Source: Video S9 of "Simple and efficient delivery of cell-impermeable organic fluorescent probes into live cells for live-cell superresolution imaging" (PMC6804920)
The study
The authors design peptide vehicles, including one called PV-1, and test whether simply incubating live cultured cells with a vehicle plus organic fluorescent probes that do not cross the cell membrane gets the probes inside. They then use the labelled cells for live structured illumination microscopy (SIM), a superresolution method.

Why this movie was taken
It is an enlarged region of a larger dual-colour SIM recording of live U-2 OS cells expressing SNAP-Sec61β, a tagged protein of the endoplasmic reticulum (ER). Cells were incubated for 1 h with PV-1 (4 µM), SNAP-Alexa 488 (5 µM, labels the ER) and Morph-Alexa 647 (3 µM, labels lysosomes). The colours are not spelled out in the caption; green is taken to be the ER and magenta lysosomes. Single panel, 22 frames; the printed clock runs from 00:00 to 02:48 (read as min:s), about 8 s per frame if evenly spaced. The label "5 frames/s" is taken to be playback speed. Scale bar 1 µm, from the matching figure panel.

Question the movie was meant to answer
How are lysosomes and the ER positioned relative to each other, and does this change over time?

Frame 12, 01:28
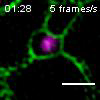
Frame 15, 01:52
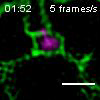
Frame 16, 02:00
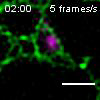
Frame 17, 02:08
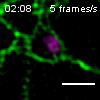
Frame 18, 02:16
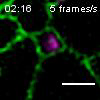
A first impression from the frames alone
A small lysosomal body appears on the ER, joins the resident lysosome through a thin neck, then is gone again. Frames: at 01:44 faint lysosomal signal overlaps ER about 0.7 µm from the lysosome. At 01:52 a spot on the upper ER wall is linked to the main body by a narrow neck. At 02:00 only faint patches remain near the enclosure's peak, and by 02:08 they have left it. The earlier notes report matching faint signal outside this crop. Established: lysosomes undergo brief kiss-and-run contacts and also emit tubules that can separate. Inference: a short visit by a small mobile organelle to a stationary one, taking place on an ER wall. Contact, fusion and budding cannot be told apart at 8 s sampling.

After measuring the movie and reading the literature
A small lysosome briefly visits a stationary one
In one event, a small moving lysosome arrives from outside the cropped view, lies beside a larger stationary lysosome at the edge of its ER cage for one or two frames (8 s apart), and is gone again; whether they truly touched or shared contents cannot be told.

First, what could not be settled. Touch, pore and depth cannot be tested in one plane at 8 s per frame. The cargo test was run and is weak: an artificial 25% gain, about what full fusion would add, comes back as only +10 to +18.5% with errors of 8-12%. The neck test is undecided.

What is seen is one visit to one resident lysosome. S9 is a pixel-for-pixel crop of S8, and S8 shows where the spot came from. No candidate is seen on the route until 01:20. At 01:28 and 01:36 a faint, striped body lies up and to the left, outside the crop and partly off the ER. At 01:44 its peak is about 0.6 µm from the resident's; at 01:52 the two centres are about 370 nm apart; at 02:00 pieces trail upward; at 02:08 the resident is alone in the crop. Signal is above the ER crosstalk ceiling, and the route boxes are nearly empty in other frames. A similar body appears 8.3 µm away at 02:08; that it is the same one is inferred. A faint spot also stays nearby, which could be a fragment.

So a tubule or bud is unlikely as the origin: the body was apart before the pairing. The neck remains open. The bridge exceeds a two-blob model by about 20 grey levels. That is within the texture of the resident alone, but a side-by-side pair in S5 fits the model with no excess, which counts against dismissing it. No gain of dye is fitted after the visit (-1.5±11% to -12±8%), though the last three frames lie above the bleaching fit.

Of three independent movies opened, one (S5) shows the same sequence: a mobile lysosome pairs with a resident in frames 14-15, lies beside it in 16 and is gone in 17. S5 carries no ER label. S10 shows lasting neighbours; S11 shows that one moving lysosome can look fragmented.

The ER overlap carries no weight, because ER surrounds the resident. The source passages describe three lysosome-ER arrangements and no lysosome-lysosome meeting, and Fig. 4i skips from 96 to 152 s. The nearest paper opened recorded lysosome kiss-and-run by SIM within 20 s; fusion with later fission is also known. What is left is one more example with the ER in view, of modest interest. Sub-second, multi-plane imaging with a lysosomal membrane marker would decide it.

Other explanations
1. Tubule or bud from the resident: against, the body is seen apart beforehand (frames 12-13). Not fully excluded for the f15 bridge itself. About 0.07.
2. Overlap at another depth without contact: untestable in one plane; about 0.35, a sub-case of the visit.
3. Kiss-and-run with a pore: allowed. The +20 excess between the two bodies leans towards it, but is within reconstruction texture. About 0.15.
4. Full fusion: leaned against by pieces trailing away in f16 and no fitted gain, but the injection test shows weak sensitivity and late frames sit above the bleaching fit. About 0.05.
5. Fusion then fission leaving a fragment: the faint f17-18 spot would fit; about 0.05.
6. Pure artefact: against, signal is above the crosstalk ceiling of 25 and lies partly off the ER in f13. About 0.03. The fragmented shapes in f12, f13 and f16 are probably motion artefacts of reconstruction (inferred from S11).
Rivals 2-5 overlap with the visit reading, so the numbers do not sum to one.

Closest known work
Nearest, opened in passages: PMC7254985, live SIM of lysosome kiss-and-run, kiss-and-fusion and fission; two lysosomes kiss within 15 s and part at 20 s. Same: brief pairing and parting, by SIM, on the same time scale. Different: nanoparticle probe; no ER label mentioned in the passages read. What is left as new is one example with the ER visible.
PMC5670236 (opened, passages): live SIM of lysosomal fusion followed after about 100 s by fission; attributes hexagonal structures inside lysosomes to fast motion of contents. It cites Bright 2005 (fusion and kissing), not opened.
PMC8186482 (opened, passages): EM of hourglass profiles and small pores between late endocytic organelles, with kiss-and-run as interpretation.
PMC8016956 (opened, passages): reconstruction artefacts on vesicles in live U2OS cells.
PMC11245118 (abstract only): ER-linked actin at lysosome fission sites; not tested here.

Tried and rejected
Green crosstalk as the source: rejected. Tubule or bud as the origin: disfavoured by the parent movie. Claim withdrawn from my first version: that the neck is shown to be unnecessary; the S5 pair fits two Gaussians without excess, while this event has +20, so it is undecided. Claim weakened: the cargo test has about 10% sensitivity; the injection run shows even +25% would be marginal. Neighbouring lysosomes as bleaching controls failed: one declined faster than the resident and the other left the measuring circle. The dim, elongated resident in f17 (peak 92 against 151 and 122) stays unexplained. Scale-bar and within-lysosome maxima in the automatic pair lists were ignored.

